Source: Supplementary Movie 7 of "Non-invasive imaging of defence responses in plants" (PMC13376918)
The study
The authors build plants that make their own light through the fungal bioluminescence pathway, with no added substrate. Luciferase is placed under a hormone-responsive promoter and the other pathway genes are always on. They test what these reporters show of jasmonic and salicylic acid signalling during development, wounding, and pathogen or pest attack.

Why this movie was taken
It belongs to a set comparing needle wounding, wounding with needles dipped in whitefly extract, and whitefly infestation in three reporter lines. This is the needle-wounding movie for the jasmonate reporter: a leaf of a 4-week-old Nicotiana benthamiana carrying pORCA3-nnLuz (labelled "Jasmonic-acid–sensitive"). Single panel, luminescence only, in false colour: black/blue is low, orange to white is high (bar 0 to 1008, units not given). Light depends on luciferase expression and also on tissue metabolism. Consumer camera, 30 s exposure, ISO 3,200, one image every 30 min for about 7 days; printed clock 0 to 165 hours. No scale bar. Wound positions are not marked.

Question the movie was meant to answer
Does light from the jasmonate reporter change after needle wounding and, if so, where, when and for how long?

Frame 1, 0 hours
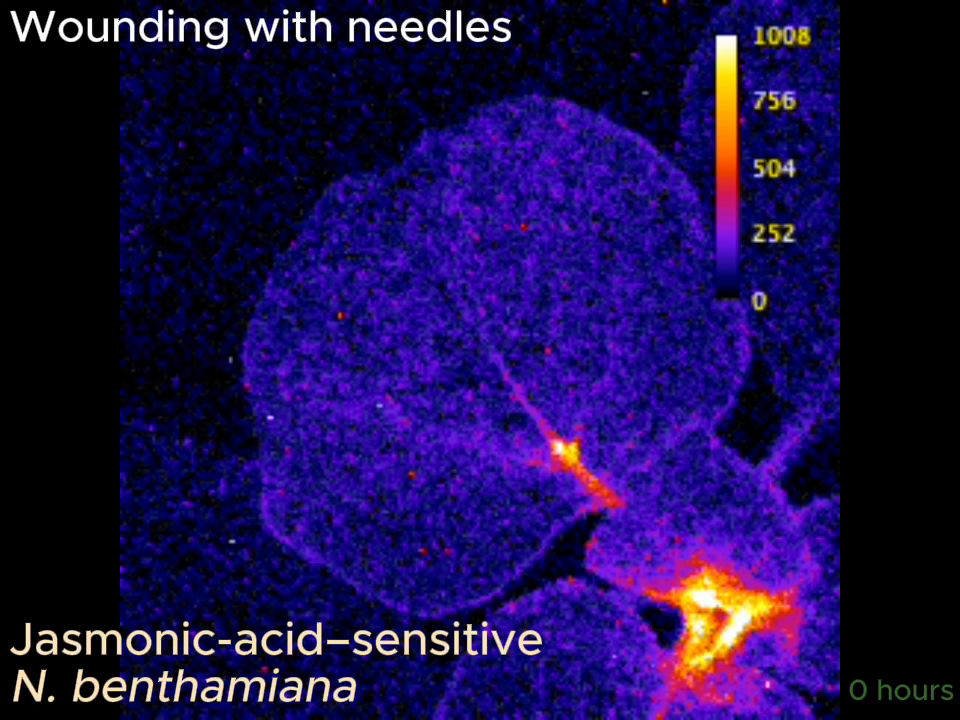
This rosette of *N. benthamiana* makes its own light: always-on fungal enzymes turn the plant's caffeic acid into a luciferin, and nnLuz luciferase oxidises it. Here the ORCA3 promoter drives nnLuz. From other work, damaged cells release fatty acids from plastid membranes and convert them to jasmonate. Its active form, JA-Ile, makes the receptor COI1 send JAZ repressors for degradation, which frees MYC-type activators to switch on promoters such as ORCA3. Needle punctures test whether that switch stays near the injured cells or spreads along veins, and how long it lasts.

At clock zero the expanded blade is almost quiet, glowing weakly and evenly just above background. The shoot apex and its youngest leaves are by far the brightest tissue, reaching the top of the scale. This probably combines basal jasmonate-pathway activity with dense, metabolically active cells rich in luciferin precursor. The lower midrib also glows, with a hot spot near the blade base. That could be a vein junction with high basal expression or damaged tissue; wounds are unmarked, and the frame does not show whether needling has already happened. Because luciferase must be transcribed and translated, punctures made only minutes earlier would probably not yet show. The quiet blade is the baseline for judging any response.

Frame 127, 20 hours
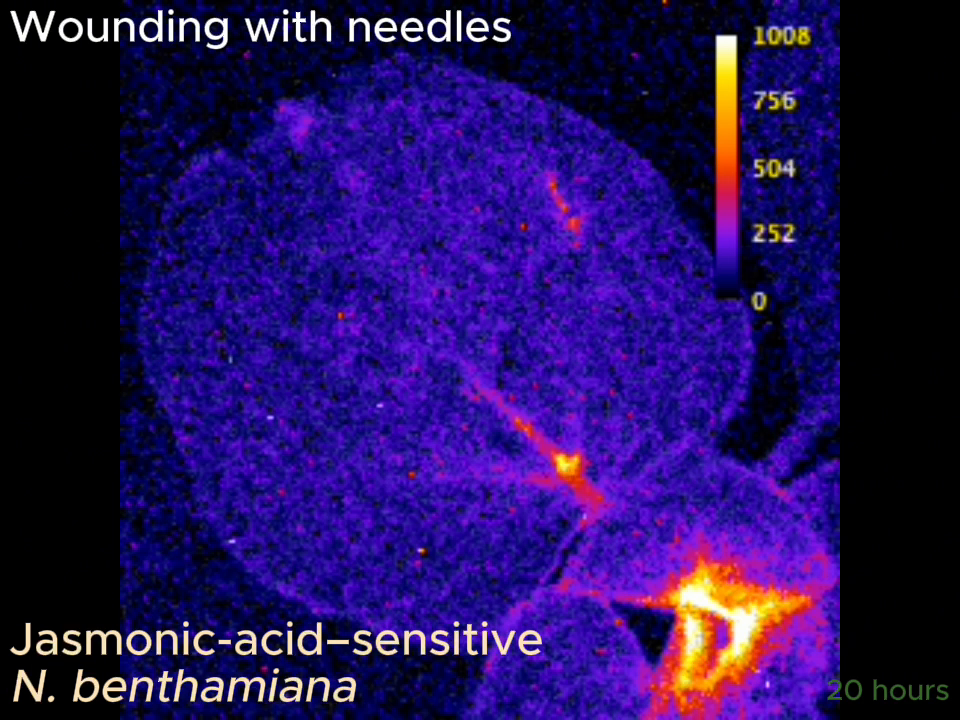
The leaf has mounted a local response that is strongest at one short strand, while most of the blade stays at baseline. A line of tissue between midrib and margin, dark at clock zero, is already faintly visible by 2-3 hours, then climbs steadily from about 230 units at 5 hours to 330 at 10 and roughly 400 at 20. A diffuse patch at the leaf tip also appears by 3 hours, peaks near 270 units at about 9 hours and settles near 215. An onset within hours fits jasmonate switching on ORCA3 and new luciferase accumulating in living cells beside punctures. When consecutive images are combined, a dark-centred spot, like a needle hole, lies against the line, so the line is probably a minor vein beside a puncture. One or two fainter rings of the same kind, about 25-50 units above their surroundings, lie elsewhere in the blade after about 14 hours. Wounding can also boost phenylpropanoid metabolism, so extra caffeic acid could add light without more luciferase.

A faint side vein rising from the basal hot spot becomes slightly clearer and points toward the line, but it fades before reaching it, so spread along veins is not shown. The hot spot stays near 900 units without clear gain. The bright zone of the shoot apex widens by about half by 18 hours; growth, leaf movement or a daily change could do this, so it is not good evidence of a systemic response. The blade also covers more area, probably through growth plus a change in leaf angle.

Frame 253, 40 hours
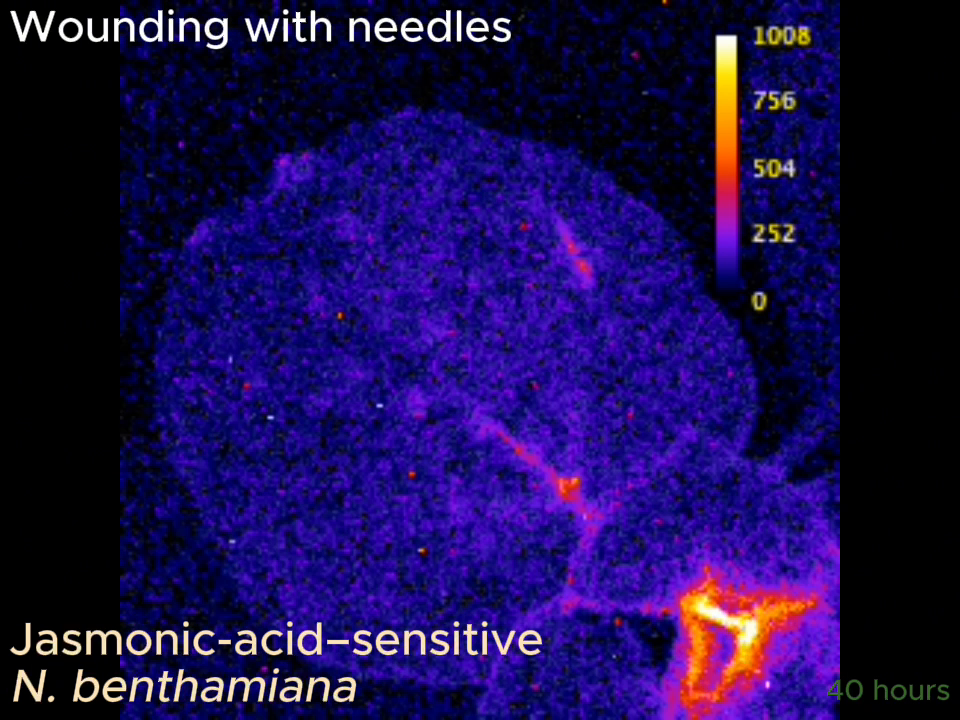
The local response keeps strengthening while the rest of the plant starts to fade, and new, weaker response sites emerge across the blade. The short line of responding tissue rises slightly, from about 400 units at 20 hours to about 440 near 33 hours, and eases back to 360-400 by 40 hours. Over the same time the midrib's basal hot spot falls by nearly half, from about 900 to 500 units. The shoot apex loses about a quarter of its summed light, although its core remains near the top of the scale.

Combining consecutive images shows at least six round spots scattered on both sides of the midrib, most emerging between about 20 and 30 hours and glowing 25-50 units above the surrounding blade. Some have a dark centre, as expected of a needle hole with living cells around it. They are therefore probably punctures, although nothing marks them. In a companion plant with always-on luciferase, needle holes also gain a brighter rim by 20-40 hours, so these haloes may reflect wound-boosted luciferin supply as well as ORCA3 activity.

The line's rise against a falling hot spot argues for locally sustained luciferase or precursor in its cells. In other work, JA-Ile is broken down by CYP94 enzymes and JAZ repressors are remade, but the line's small late decline is too slight to assign to that. No glow spreads outward from the line. The blade's distal edge retreats, most likely because the leaf changes angle rather than shrinks.

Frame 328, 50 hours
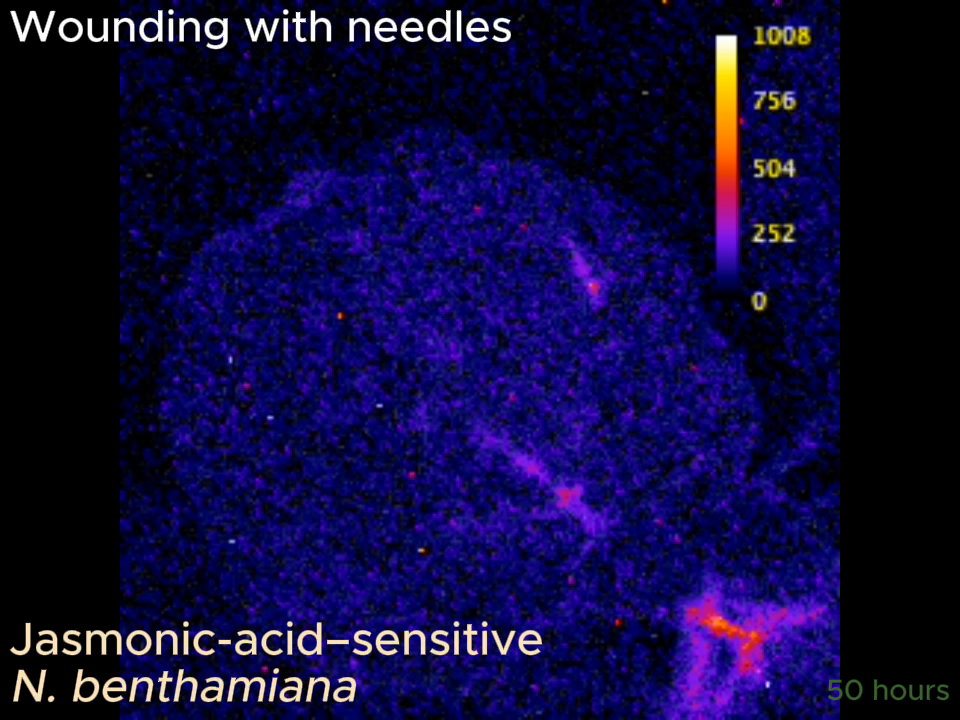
The whole plant is now losing light steeply, so the fading near the wounds cannot be read as jasmonate signalling closing locally. The shoot apex falls from the top of the scale to peaks of about 600 units and loses more than half its summed light. The midrib hot spot drops from about 500 to 360, and the petiole glow nearly disappears. The blade loses about a third. The short line falls least, from about 400 to 350, so it now nearly matches the hot spot. The fainter round spots persist as the blade dims around them.

A companion ORCA3 plant carrying whiteflies but no needle wounds loses about half its apical light in the same hours, so needling is unlikely to cause the drop. A needle-wounded plant with always-on luciferase loses only about 15-20% over this period. Less fuel for the reaction (caffeic acid, malonyl-CoA or NADPH) probably contributes, but alone may not explain the deeper loss here. A plant-wide fall in ORCA3 activity, followed by luciferase turnover, is at least as likely. These are different plants with different brightness, so the comparison is only suggestive.

JA-Ile breakdown at the wounds can be neither shown nor excluded. The line remains confined, and no strong new site lights up.

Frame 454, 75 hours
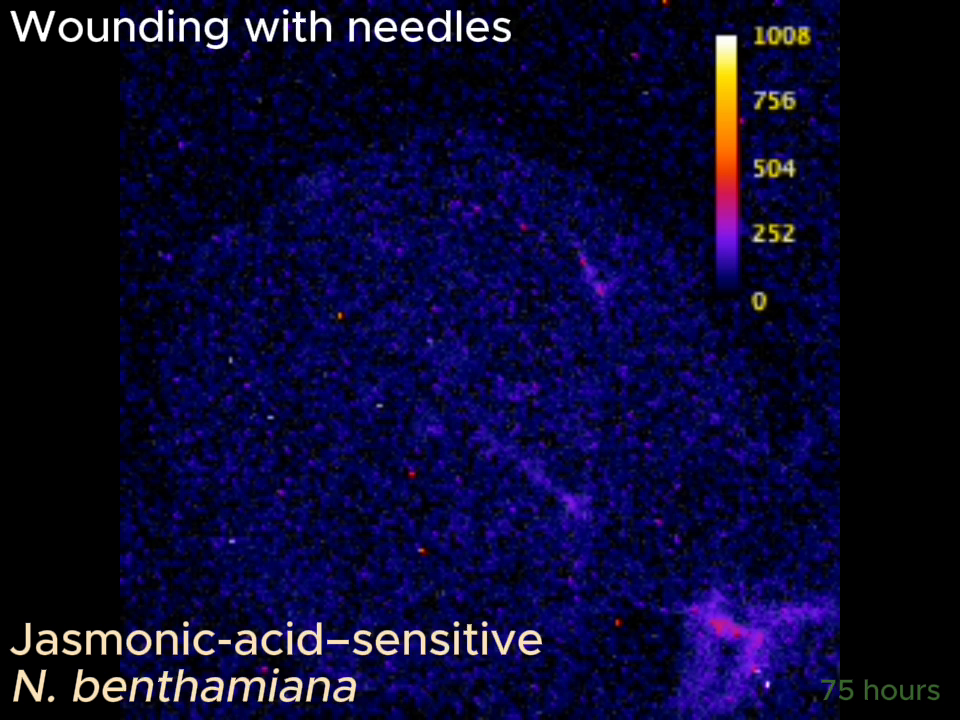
The plant pauses its decline, slightly rebrightens, then loses light in all its glowing tissues together. The shoot apex bottoms out near 57-60 hours and regains about 10% of its summed light by 66-67 hours, while the midrib hot spot and the short responding line hold near 270-330 units. By 75 hours the apex has lost about 40% of that, its peaks near 330 units; the hot spot is at about 200-250 and the line near 190-220. The blade is down to a dim glow, and the faint round spots can still be traced when images are combined.

The decline is therefore stepwise, with its steepest phases near 48 and 74 hours, about 26 hours apart. A companion ORCA3 plant with whiteflies and no needle wounds pauses, rebrightens and drops at the same clock times. That makes a daily rhythm, from the plant's clock or from the room's schedule, more likely than anything started by the needles. It could act through phenylpropanoid supply: in wild tobacco, a phenylpropanoid conjugate, coumaroyl tyramine, peaks by day (PMC3196511). Rhythmic ORCA3 activity or leaf movement could also contribute.

The line persists at the same brightness as the hot spot, so its cells still hold more luciferase or luciferin than their neighbours, but this does not prove that ORCA3 remains active. No spread is visible.

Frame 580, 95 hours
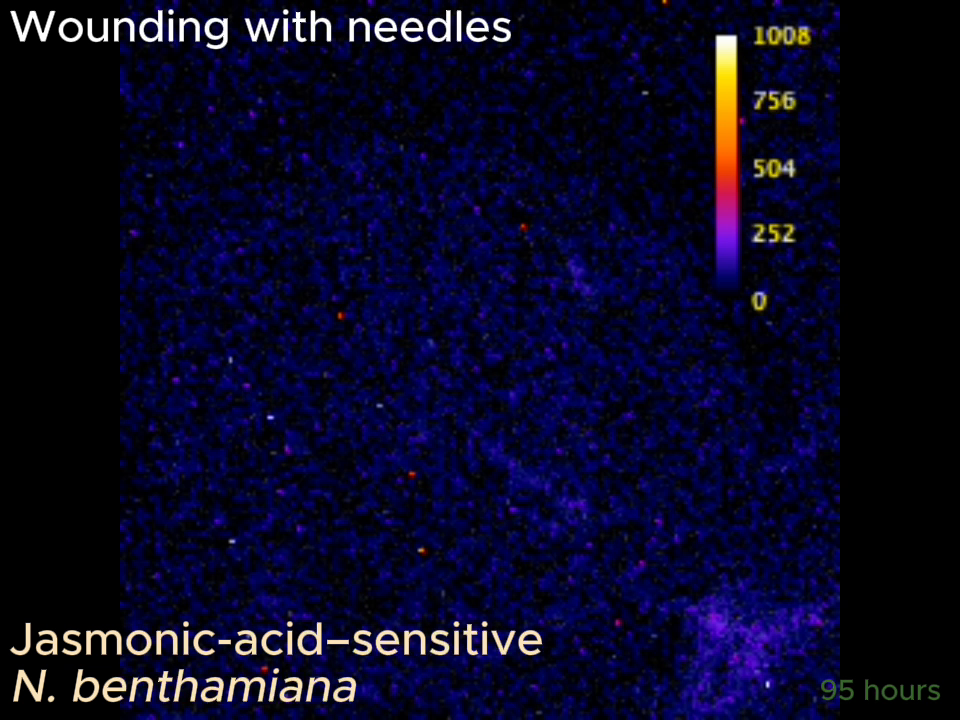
The plant keeps losing light, but its wound-associated line still stands well above the blade around it. The shoot apex falls from peaks near 330 units to about 220, the midrib hot spot from about 200-250 to 120, and the short responding line from about 190 to 115. The blade, at only about 13 units above background, merges with camera noise in single images. This means its light is near the detection limit, not that luciferase is absent.

The loss again comes in steps. The apex drops until about 82 hours, holds and regains roughly 8% by 90-92 hours, then falls once more; the line and midrib fade mainly after 90 hours. Apical maxima now recur near 41, 67 and 92 hours, about 26 hours apart, and the companion whitefly plant peaks at nearly the same times. This supports a daily rhythm riding on a continuing decline, although a scheduled change in the room could impose it.

Because the apex, which grows and imports sugar, fades along with the mature leaf, the cause is probably plant-wide. Falling carbon or NADPH supply for luciferin recycling and a general fall in ORCA3 activity both fit. The line's fading therefore cannot time the end of jasmonate signalling. It keeps pace with the hot spot and does not visibly spread.

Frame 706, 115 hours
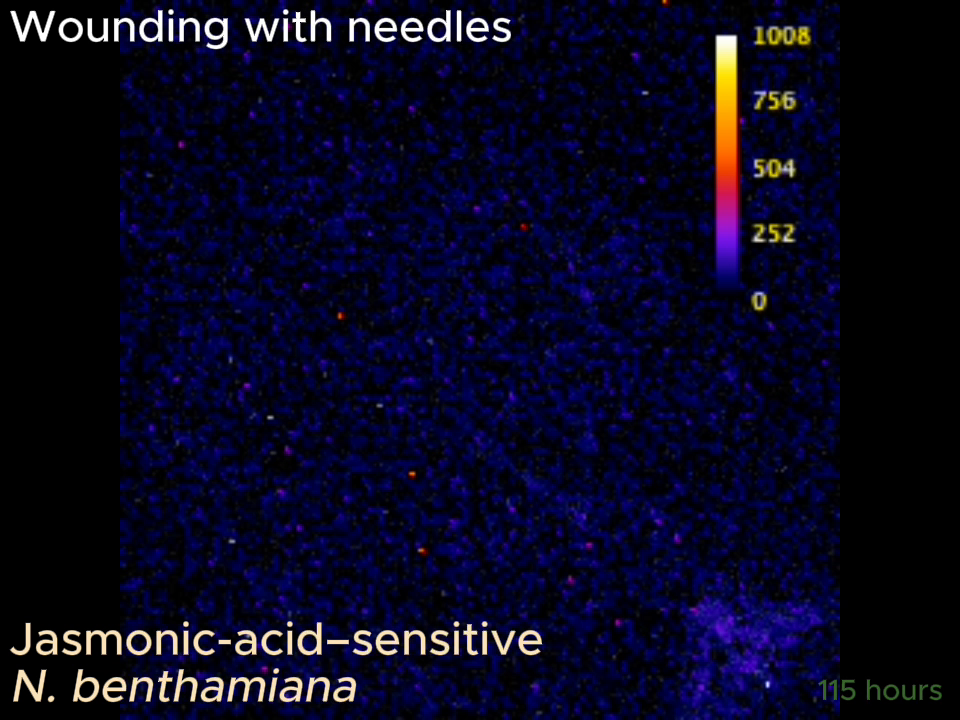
The shoot apex dims for another few hours and then settles to a low, steady output, while the mature leaf slips below what a single image can show. The apex loses about a quarter of its light between 95 and 105 hours, then holds to the end of the interval with peaks near 150-170 units. Combining consecutive images shows the short responding line and the midrib hot spot still present near 90 units at 115 hours, about three times the surrounding blade; in single images only traces of either remain. The isolated bright points keep fixed positions and are camera hot pixels, not wound cells.

The apex probably stays visible because its young cells began with more luciferase and luciferin, import sugar and maintain active phenylpropanoid metabolism, or because basal ORCA3 activity continues there. Its plateau, like the pauses near 60 and 85-90 hours, again follows a drop and fits a daily rhythm on a falling baseline. Light production has not failed throughout the plant, but the frames cannot separate fuel shortage from fading luciferase in the leaf. No second wave or spread of the response is visible, although a weak one would now be undetectable.

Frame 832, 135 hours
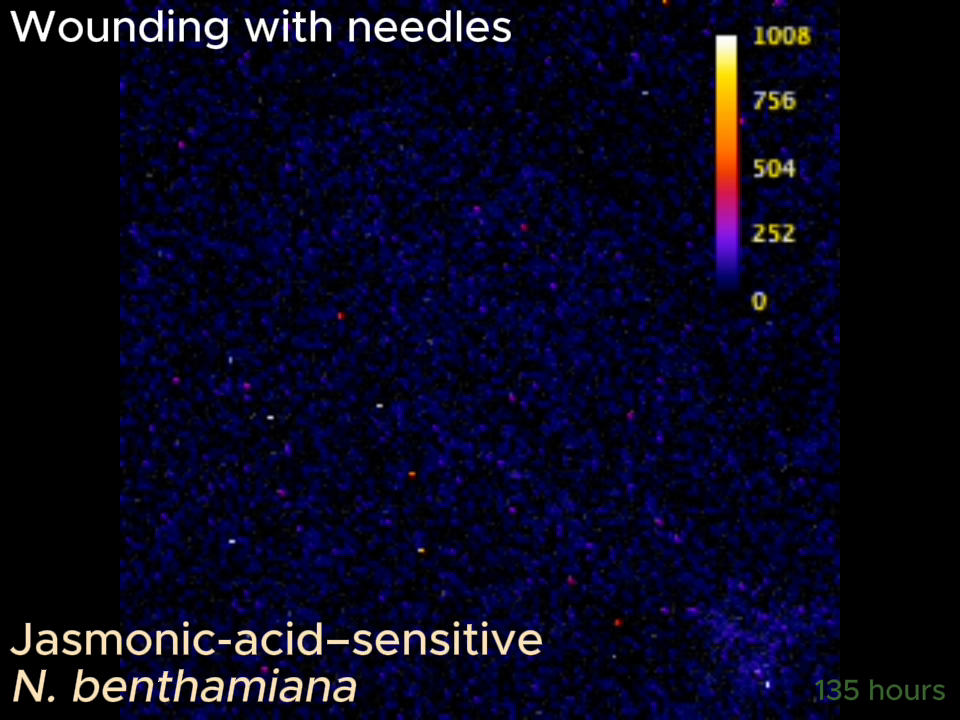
The shoot apex is now losing its light again, so its plateau was only a pause. The apex holds until about 120-124 hours, then drops quickly and becomes dimmer and patchier; by 135 hours it has lost about 40% of its light and is a diffuse glow of roughly 100-150 units. Its outline also shifts, so young leaves moving or shading one another may explain some of the patchiness, but probably not the overall loss. This is the fourth such drop, with earlier ones near 48, 74 and 97 hours, so the roughly daily stepping of the decline continues.

Sugar import does not protect the apex from the decline. Its cells probably began with more luciferase and luciferin, and so stayed detectable longer as supply, metabolism or basal ORCA3 activity fell.

In the mature leaf, single images no longer show the short responding line or the midrib's basal hot spot by 135 hours. Combining several hours still brings out a weak line to about 135 hours, before it merges with noise. That marks the detection limit, not the end of jasmonate signalling. No new response site appears.

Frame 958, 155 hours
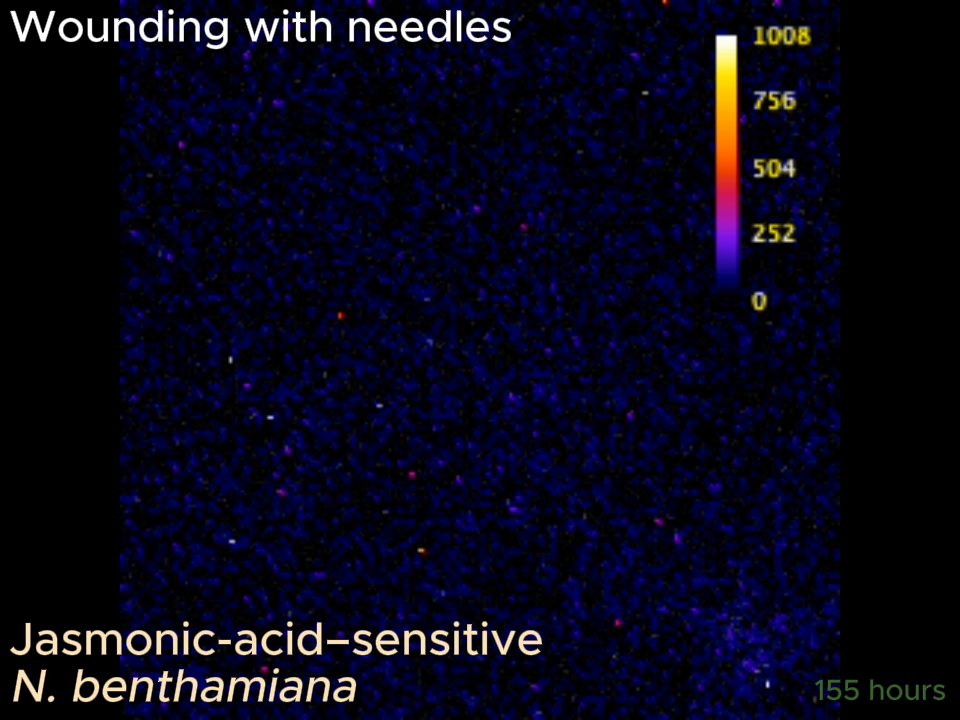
The shoot apex loses more light and then levels off at a very low output, while the mature leaf stays below detection. Its summed light falls by about 40% between 135 and 148 hours, a slow loss that single noisy images hide, and then stays flat to 155 hours and beyond as a diffuse glow near 100 units.

That residual glow means some apical cells still hold working luciferase and have oxygen and luciferin. Because the reaction consumes luciferin, they are probably still making or recycling it, so the pathway has not stopped altogether. Whether ORCA3 is still being transcribed there, or older luciferase is simply lingering, cannot be told.

Neither the presumed wound line nor the midrib returns, and no late response appears in the blade. With the leaf this dark, a weak jasmonate response would go unseen, so the silence does not show that signalling has ended.

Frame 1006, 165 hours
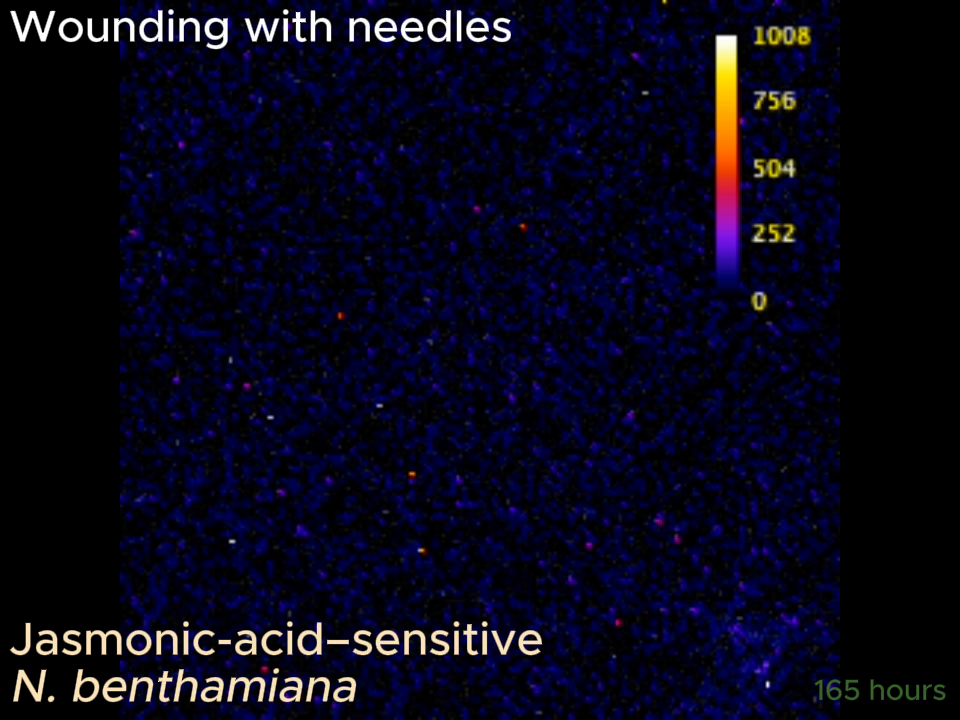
The plant did not visibly change in these last hours. Some cells of the shoot apex keep making light at roughly 100 units, varying only as much as neighbouring time points do, so the low, flat level continues. Those cells still have working luciferase and a luciferin supply. The mature leaf stays below detection, with no late response at the presumed wounds or along the midrib.

Over the week, this leaf answered most strongly at one short line of tissue that appeared within 2-3 hours, kept rising to about 33 hours and never visibly spread along veins. A tip patch appeared as early, and fainter round haloes emerged at scattered sites over the first day or so, some around dark, needle-hole-like centres. That fits local jasmonate switching on ORCA3 beside injured cells, although unmarked wounds leave the link to the needle inferred. The line then faded along with unwounded tissue, so its disappearance gives no reliable duration for jasmonate signalling.

The companion needle-wounded plant with always-on luciferase also dims, by about three quarters over the week, while this plant's apex loses about 96%. Failing luciferin supply or metabolism thus probably explains part of the loss, and falling ORCA3 activity may add to it. An unwounded leaf of the same line, imaged in parallel, would test this.

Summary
This *N. benthamiana* plant makes luciferin through always-on fungal enzymes, and the ORCA3 promoter sets luciferase level. From other work, wounding raises JA-Ile, which triggers JAZ breakdown through COI1 and frees MYC activators; in periwinkle, MYC2 binds the ORCA3 promoter directly (PMC12030399). Light therefore reports promoter history multiplied by luciferin supply and metabolism.

At 0 hours the shoot apex and a midrib hot spot already glow strongly, while the blade is nearly quiet. Within 2-3 hours a short line of tissue between midrib and margin, and a patch at the leaf tip, begin to glow. The line reaches roughly 400 units by 20 hours and 440 near 33 hours, while the hot spot is already fading. By 20-30 hours, faint round haloes, some with dark centres, also stand out across the blade when images are combined.

From about 42 hours all tissues dim in roughly daily steps. The line remains above the blade in combined images until about 135 hours. Only a weak apical glow remains at 165 hours.

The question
The movie answers partly. Jasmonate-reporter light does increase locally: the line is absent at 0 hours, visible by 2-3, clear by 10 and highest near 33. The haloes suggest that several other punctures respond more weakly and later, by about 25-50 units. A faint side vein points from the midrib toward the line, but no glow visibly travels between them or spreads across the blade. The line's light remains traceable for about five and a half days.

Two limits remain. Wound positions are unmarked, so linking line and haloes to needle punctures is an inference. Tissues outside the line fade too, so neither its fading nor its persistence times the end of jasmonate signalling. In a companion needle-wounded plant with always-on luciferase, light also falls, and needle holes gain brighter rims, so part of both the decline and the haloes may be metabolic.

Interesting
1. The plant's light falls in steps, with apical maxima near 41, 67, 92 and 120 hours, about 26 hours apart. A whitefly-carrying ORCA3 plant without needle wounds peaks at nearly the same times. I am fairly confident of the rhythm but not of its source: the plant's clock, the room's schedule, leaf movement, luciferin supply or ORCA3 activity. Image unwounded plants under constant and shifted light, and supply caffeic acid.

2. This plant's apex loses about 96% of its light over the week, whereas the always-on plant loses about three quarters; between 40 and 52 hours the contrast is greatest. Falling ORCA3 activity may therefore add to fuel shortage. Confidence is low to moderate, because these are single plants of very different brightness. Measure luciferase transcripts and protein alongside caffeic acid in both lines.

3. The line starts below half the hot spot's brightness and matches it from about 60 to 95 hours, and the haloes also persist while the blade dims. Injured tissue may retain extra luciferase or wound-induced phenylpropanoids. The relative persistence is clear; its cause is not. Quantify marked punctures in ORCA3 and always-on leaves, then measure luciferase transcripts and caffeic acid beside them.

